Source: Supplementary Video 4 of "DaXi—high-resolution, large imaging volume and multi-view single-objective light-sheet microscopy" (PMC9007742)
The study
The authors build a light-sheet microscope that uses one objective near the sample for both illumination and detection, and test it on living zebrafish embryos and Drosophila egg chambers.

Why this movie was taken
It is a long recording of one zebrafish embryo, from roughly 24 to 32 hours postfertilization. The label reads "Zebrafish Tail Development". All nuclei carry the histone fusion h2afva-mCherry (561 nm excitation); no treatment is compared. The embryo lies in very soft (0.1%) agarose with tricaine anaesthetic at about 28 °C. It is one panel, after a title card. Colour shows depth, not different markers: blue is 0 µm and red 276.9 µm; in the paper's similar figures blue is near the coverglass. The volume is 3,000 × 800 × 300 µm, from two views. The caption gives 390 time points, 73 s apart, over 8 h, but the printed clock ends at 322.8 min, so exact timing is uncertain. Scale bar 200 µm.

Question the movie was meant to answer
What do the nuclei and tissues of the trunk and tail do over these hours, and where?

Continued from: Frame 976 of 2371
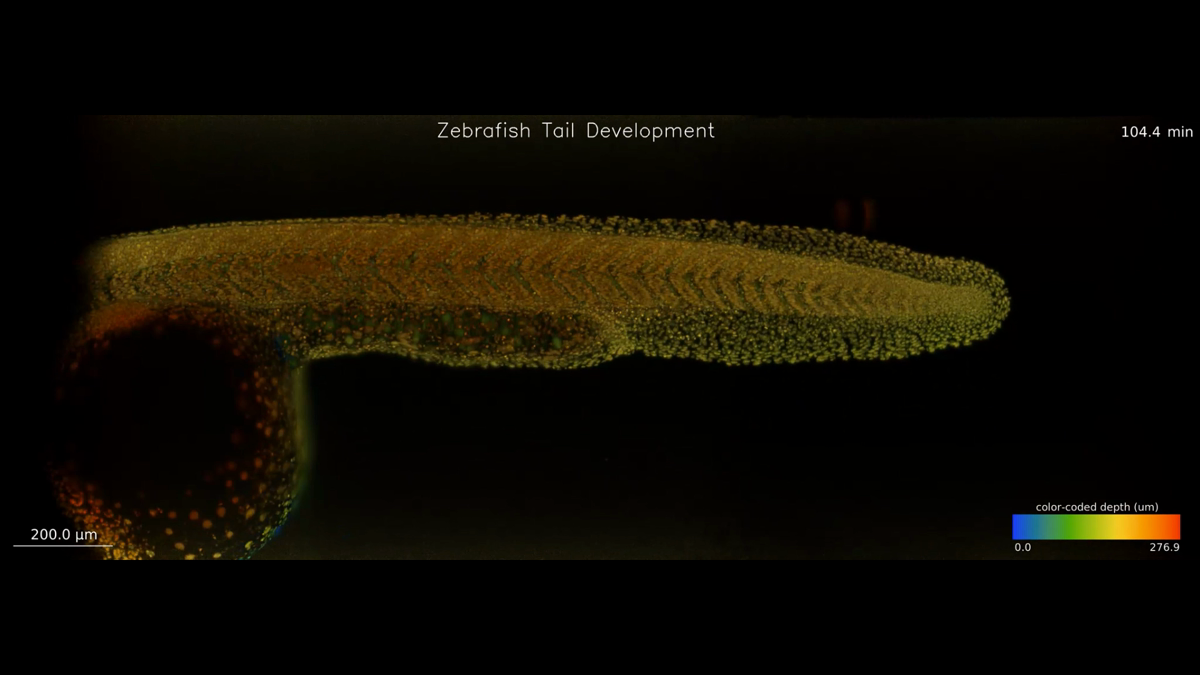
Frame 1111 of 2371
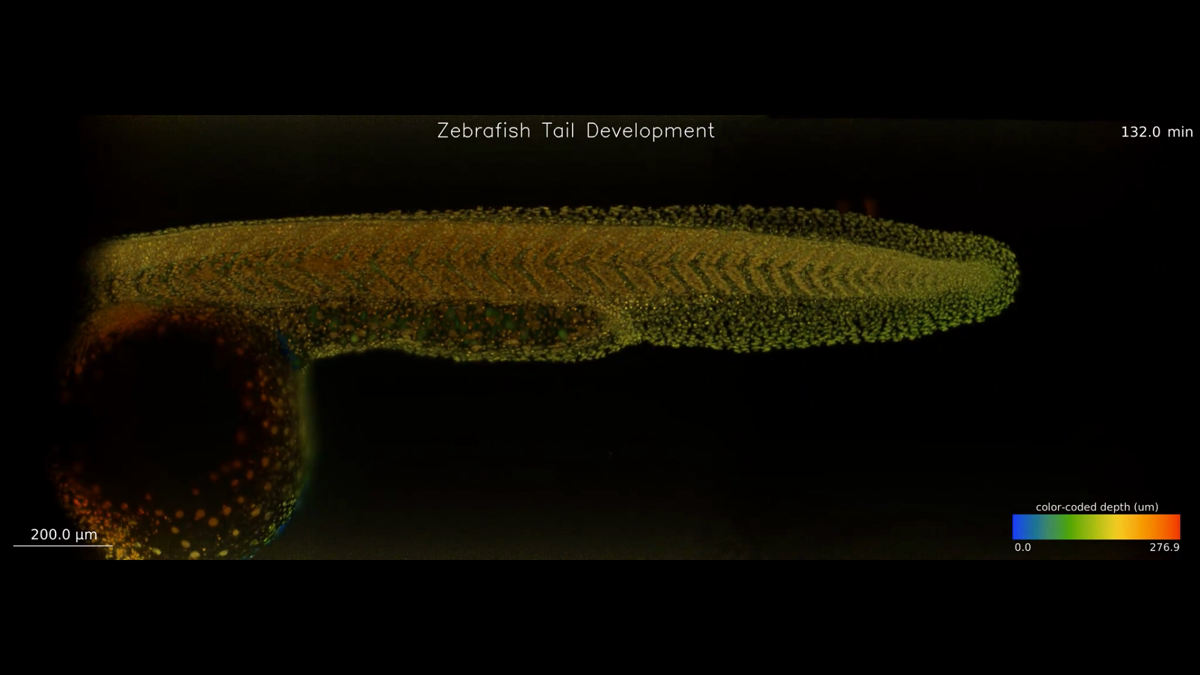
The lateral line primordium is now clearly migrating. Its packed nuclei move about 25-30 µm tailward past the chevrons from 104.4 to 132.0 min. Because it changes position relative to the myotomes, it is not being carried by the body. In other work the primordium runs between skin and somites, following chemokine made by the muscle pioneers (PMC7688310); nothing here reports that signal.

The tail also lifts smoothly, with none of the earlier jumps: its tip rises about 45 µm dorsally, the vent about 20 µm and the anterior back barely. About half of this is the whole axis pivoting, because trunk and tail tilt up together; the rest is a degree or so of dorsal bending. Notochord stiffening could contribute, but slow relaxation of the agarose would do the same.

The tip advances about 18 µm, the vent about 15 µm. Vent-to-tip length still grows about 10 µm as the tail rises, near 25 µm per hour.

Myotome chevrons become clearer along the trunk and closer to the tip, but a slow roll exposing the flank could cause this, so I would not count new segments. No divisions can be resolved.

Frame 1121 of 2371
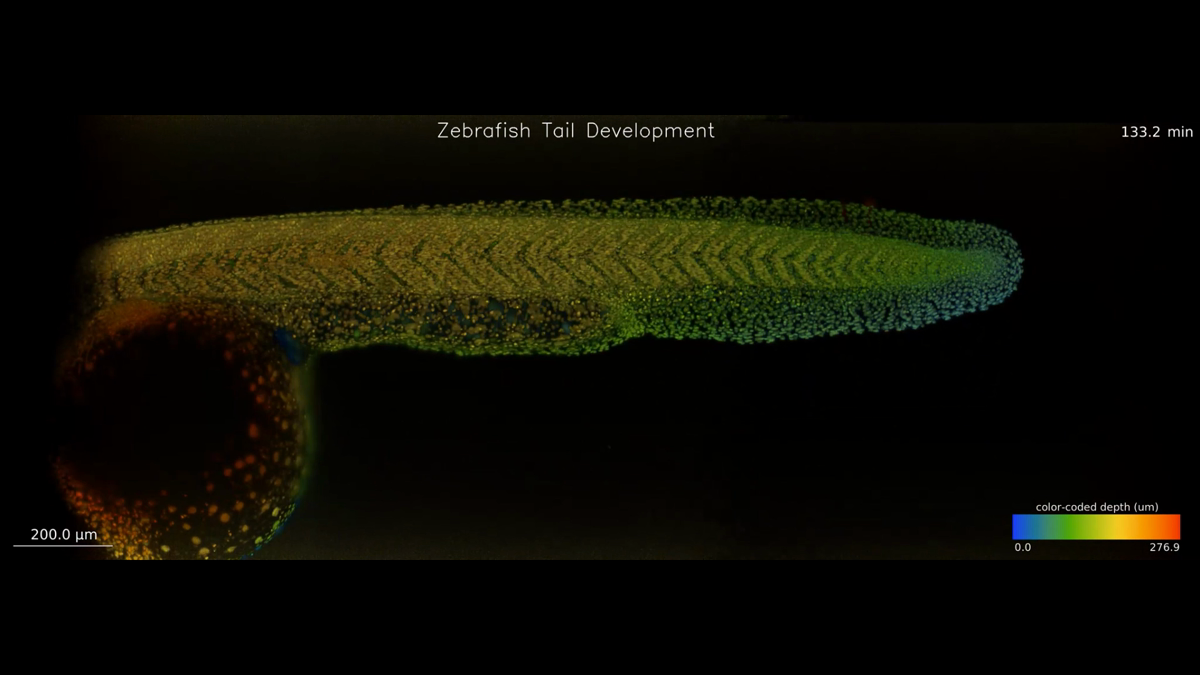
The tail flicks toward the coverglass in a single 1.2 min step, ending the smooth lift. The depth change grades along the axis: the anterior trunk shifts about 20 µm, the region near the vent about 45 µm, and the tip about 70 µm. The body therefore bent or pivoted sideways; moving the whole scanned volume would have shifted every tissue alike. The tip also rises about 20 µm dorsally and the vent about 15 µm, while faint deep objects beside the dorsal fin stay put, so the embryo moved past its surroundings. A residual muscle twitch or a sudden release of the tail by the soft agarose could do this, and nuclei alone cannot distinguish them.

Tip, vent and anterior trunk all move about 6-8 µm tailward together, so the tip's advance is a slide of the whole body, not growth, which would add under 1 µm. Myotome chevrons keep their order. They and the gaps in the ventral fin fold look clearer, probably because the viewing angle changed rather than because cells rearranged.

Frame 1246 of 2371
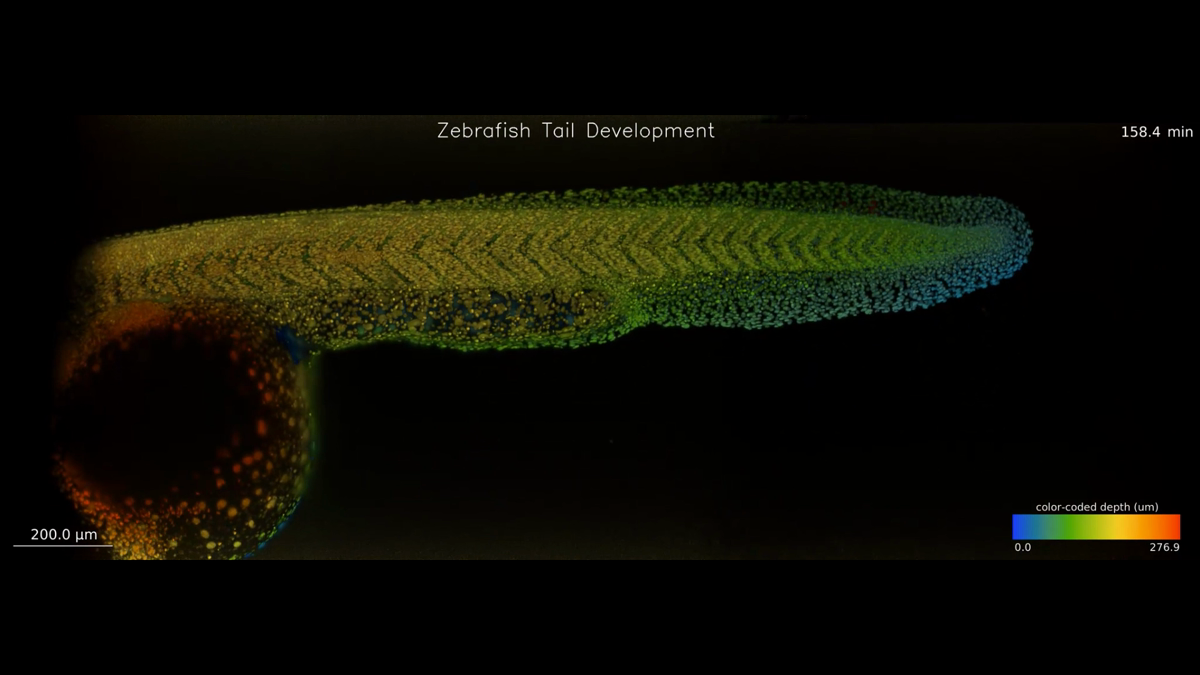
The tail keeps the flicked posture, swings further, and lifts while it lengthens slowly. By 138.0 min the tip reads only about 20 µm deeper again, roughly a quarter of the flick, so most of the sideways bend persists. At about 145-146 min the tail moves toward the coverglass again and mostly stays there. Such steps point to residual muscle activity or yielding agarose, rather than growth.

The dorsal rise is steadier: tip and tail fin margins rise about 45 µm in 25 min, the vent about 20 µm, and the anterior back almost none. Trunk and tail tilt together, the tail roughly twice as much, so a pivot combines with slight dorsal bending. The tip advances about 18 µm and the vent about 11 µm, and vent-to-tip length grows about 10 µm, or roughly 25 µm per hour.

The lateral line primordium advances about 50-60 µm past the myotomes, so its nuclei now blur a chevron apex that was crisp ahead of it. That pace, roughly 2 µm per minute, lies at the upper end of the 1-2 µm per minute reported in other embryos (PMC5393887). Chevrons keep their order; neither new boundaries nor divisions can be resolved.

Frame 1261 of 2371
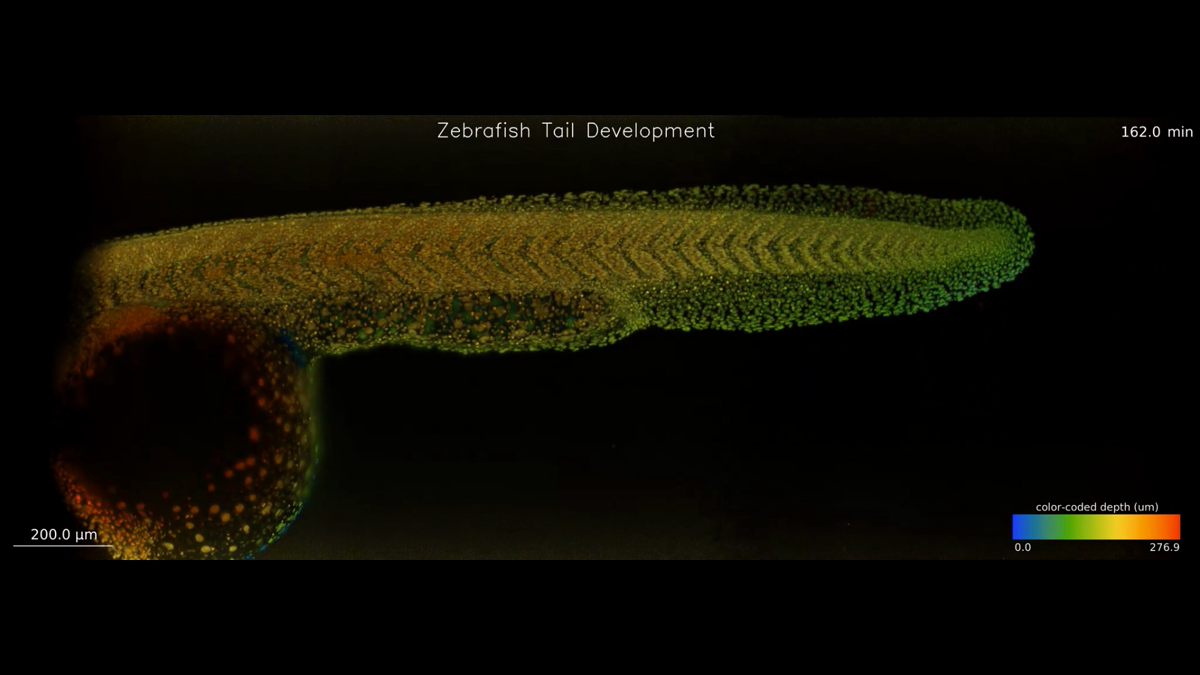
The tail swings back away from the coverglass in a single 1.2 min step, then holds that posture through 162.0 min. The depth change is graded: the tip and caudal fin fold read several tens of micrometres deeper, the vent and trunk less, and the main yolk hardly changes. The body therefore pivoted or bent sideways. The tail and yolk extension also drop about 10-15 µm ventrally, then partly recover by 162.0 min, as expected if the axis and soft gel spring back. Residual muscle activity or slipping agarose could drive this; nuclei alone cannot tell which.

This reversal also shows that the shallow posture of the previous interval was not a lasting result of straightening.

The tail is now more level, yet its tip advances only a few micrometres, so tilt probably distorted earlier length estimates only slightly. Growth would add about 2 µm, too little to measure. Myotome chevrons and fin-fold nuclei keep their order, so no cell rearrangement is evident.

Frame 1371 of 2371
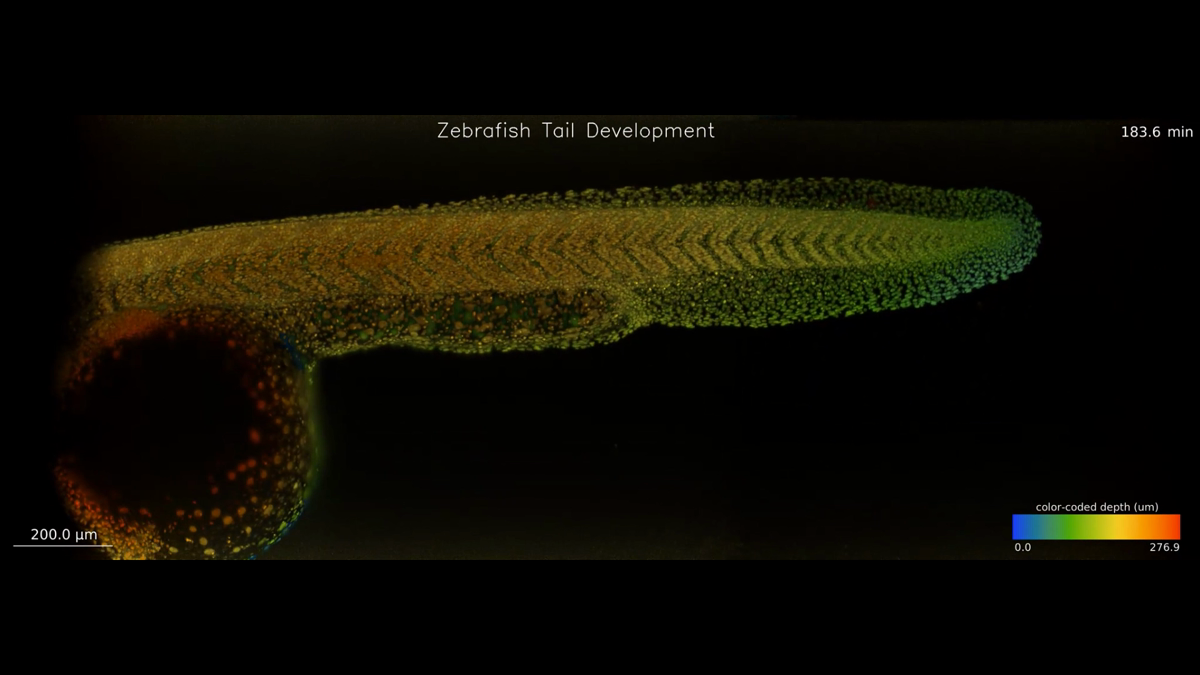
The tail resumes slow lengthening, while its sideways bend still wavers. From 162.0 to 183.6 min the tip advances steadily by about 12 µm and the vent about 7 µm, and vent-to-tip length grows about 8 µm, or 20-25 µm per hour. Tail myotomes stretch at about 3% per hour, much as before.

The tail end reads slightly shallower at 165.6 min, deeper again by 169.2-172.8 min, then tilts progressively toward the coverglass by 183.6 min. The lengthening continues through this reversal, so changing tilt alone is unlikely to explain it. Stretching within already formed myotomes fits notochord expansion, which in other embryos drives about 13% elongation of segmented tissue in 5 h and is blocked when vacuolation is inhibited (PMC8327291). Neither the notochord nor its vacuoles are visible here.

The tip also rises about 20 µm dorsally and the vent about 6 µm, while the anterior back drops about 8 µm: the axis pivots. Faint deep objects behind the dorsal fin stay put.

The lateral line primordium moves another 35 µm or so along the mid-flank, and the gap at the myotome border behind it becomes sharp again as it leaves. No new boundary or division can be resolved.

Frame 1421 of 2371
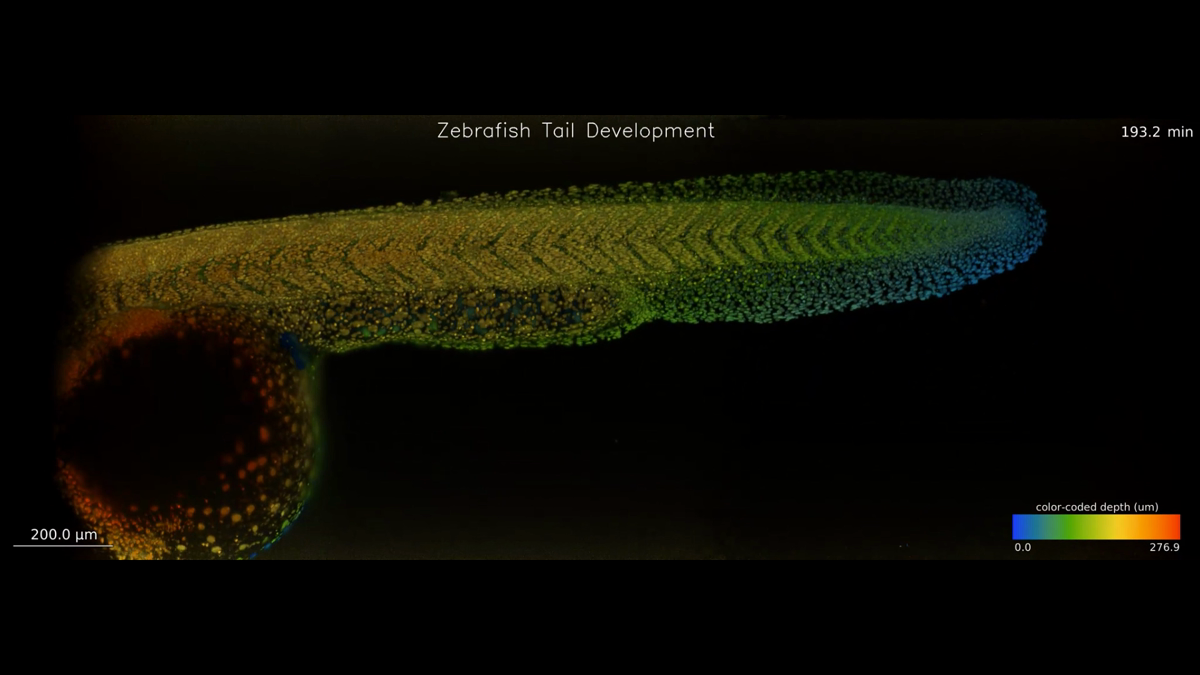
The tail swings toward the coverglass between 183.6 and 184.8 min, then largely holds that posture. The main yolk barely changes depth and the trunk shifts modestly, whereas the caudal fin fold jumps to near the shallow limit. The body has therefore bent or pivoted sideways rather than grown there. The tip rises about 17 µm dorsally, much of it in the same step. By 193.2 min the ventral fin fold has partly relaxed, but the tip remains shallow. A residual muscle twitch could have started the swing, but its persistence makes yielding agarose or a new resting bend at least as likely.

The tip also moves about 10 µm tailward, but trunk and vent slide 6-8 µm with it. Growth at the earlier rate would supply only 3-4 µm, so posture explains most of the advance and no new elongation rate can be drawn. Myotome chevrons and fin-fold nuclei keep their order, showing the tissues are carried intact, while the lateral line primordium remains visible on the trunk flank. No division or new boundary can be resolved.

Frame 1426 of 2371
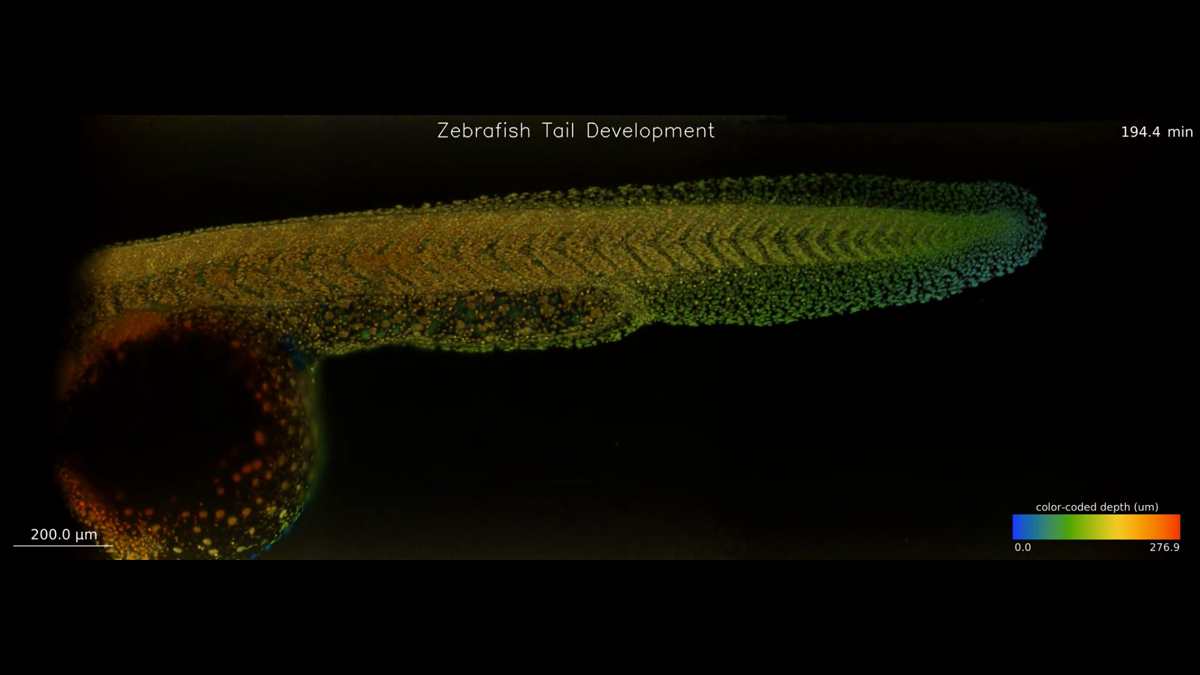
The tail swings partly back away from the coverglass in a single 1.2 min step, so the shallow posture it had held for about ten minutes was not a stable new resting bend, as I had suggested it might be. The depth change is again graded: caudal and ventral fin fold read tens of micrometres deeper, the trunk slightly deeper, and the main yolk hardly changes, so the axis bent or pivoted rather than the whole embryo sinking. Tail and vent also drop about 5-10 µm ventrally, while the tip does not measurably advance; growth would supply less than 1 µm. A residual muscle twitch, or stored bend released as the soft agarose yields, could each do this.

Tail chevrons and fin-fold nuclei keep their order. Bright, rounded nuclei just beneath the myotomes behind the vent travel with them; their position suits the posterior blood island, but nuclei alone cannot identify them as blood precursors.

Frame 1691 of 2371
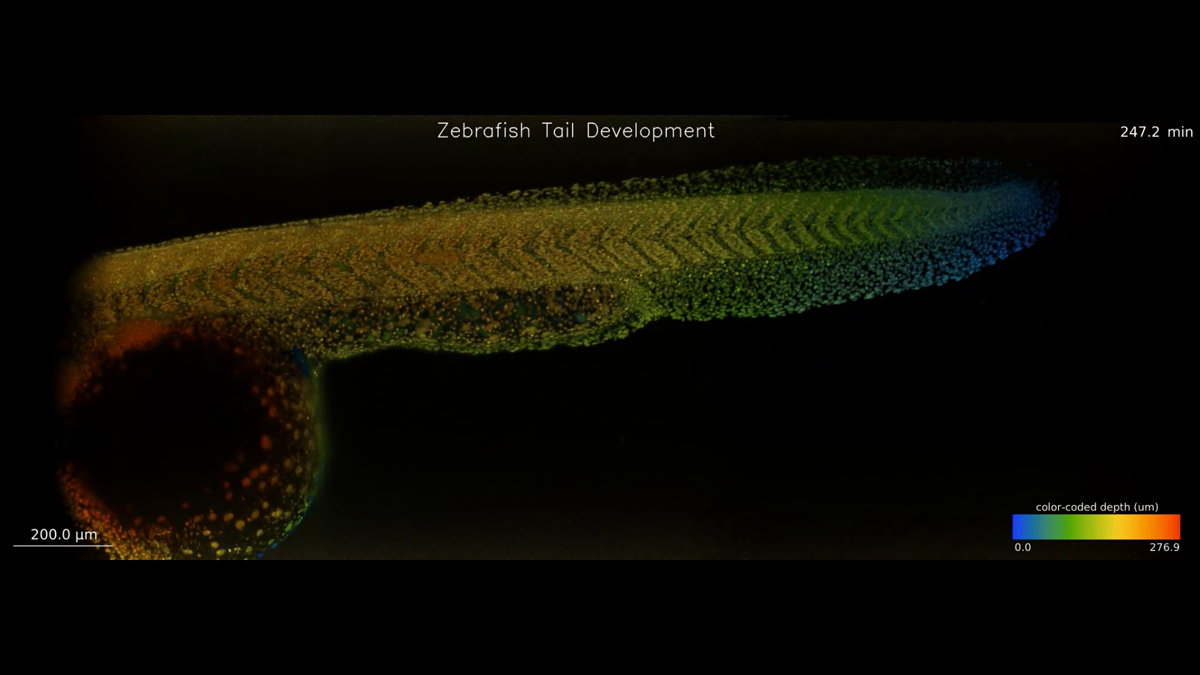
The lateral line primordium makes its clearest run: its packed nuclei move about 100 µm tailward along the horizontal midline of the flank in 53 min. They cover the chevron apices in their path, and the borders behind them sharpen again. The cluster keeps its compact form, which fits a collective migration.

The tail meanwhile lifts and lengthens smoothly. It barely rises until 202.8 min, then by 247.2 min its end rises about 40 µm and the vent about 9 µm, while the anterior trunk drops slightly. The axis thus pivots, and the tail also bends dorsally by nearly 2° more than the trunk. The axis was already close to straight, so this is dorsal flexing rather than straightening. Lopsided notochord stiffening or slow agarose relaxation could cause it. The tail end also tilts steadily toward the coverglass.

The tip advances about 25 µm and the vent about 15 µm, while vent-to-tip length grows about 20 µm, or 20-25 µm per hour. Tail myotomes again stretch nearly 3% per hour, smoothly, unlike the one-step flicks. The tip lies near the shallow limit, where clipped nuclei could hide some length. No new segments or divisions can be resolved.

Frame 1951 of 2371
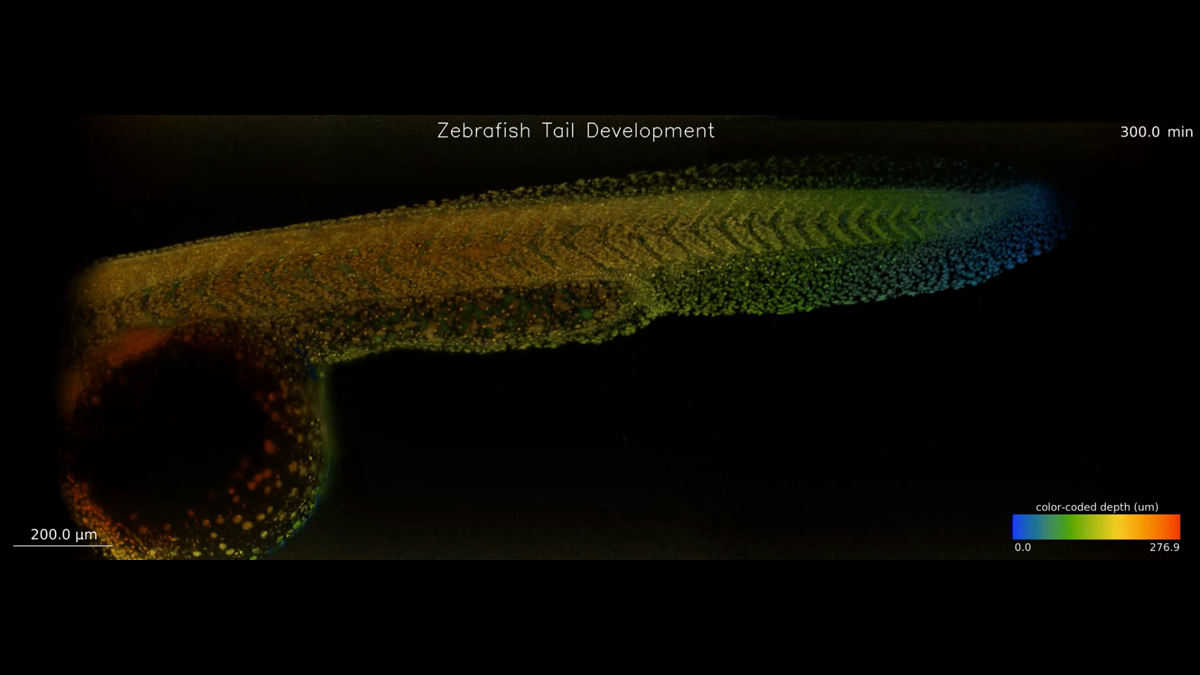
The tail keeps lengthening although its dorsal lift stops. From 247.2 to 300.0 min the tail myotomes stretch by another 2.5%, about 13 µm over a 520 µm stretch, the same rate as before. The tip advances about 16 µm and the vent about 15 µm, so the vent-to-tip measure misses much of this as the tail changes angle. The dorsal bend partly reverses, by about 3°, as the tail levels and the trunk keeps tilting. Elongation therefore continues without dorsal flexing, so the lift was not simply a sign of growth; yielding gel or body posture may set it.

The lateral line primordium advances about 80 µm past the myotomes. It looks longer by 278-300 min, with a looser trail behind a dense front. Trailing cells may be lagging before deposition as a neuromast, but no separate rosette is resolved.

Trunk and yolk extension drift about 15 µm deeper, mostly before 291.6 min, while the tip stays shallow; a slow roll or settling in the gel fits this. Caudal fin-fold nuclei near the shallow limit fade, probably clipped rather than lost. Large, widely spaced yolk nuclei keep their pattern; their size suits the yolk syncytial layer, whose nuclei no longer divide at this age.

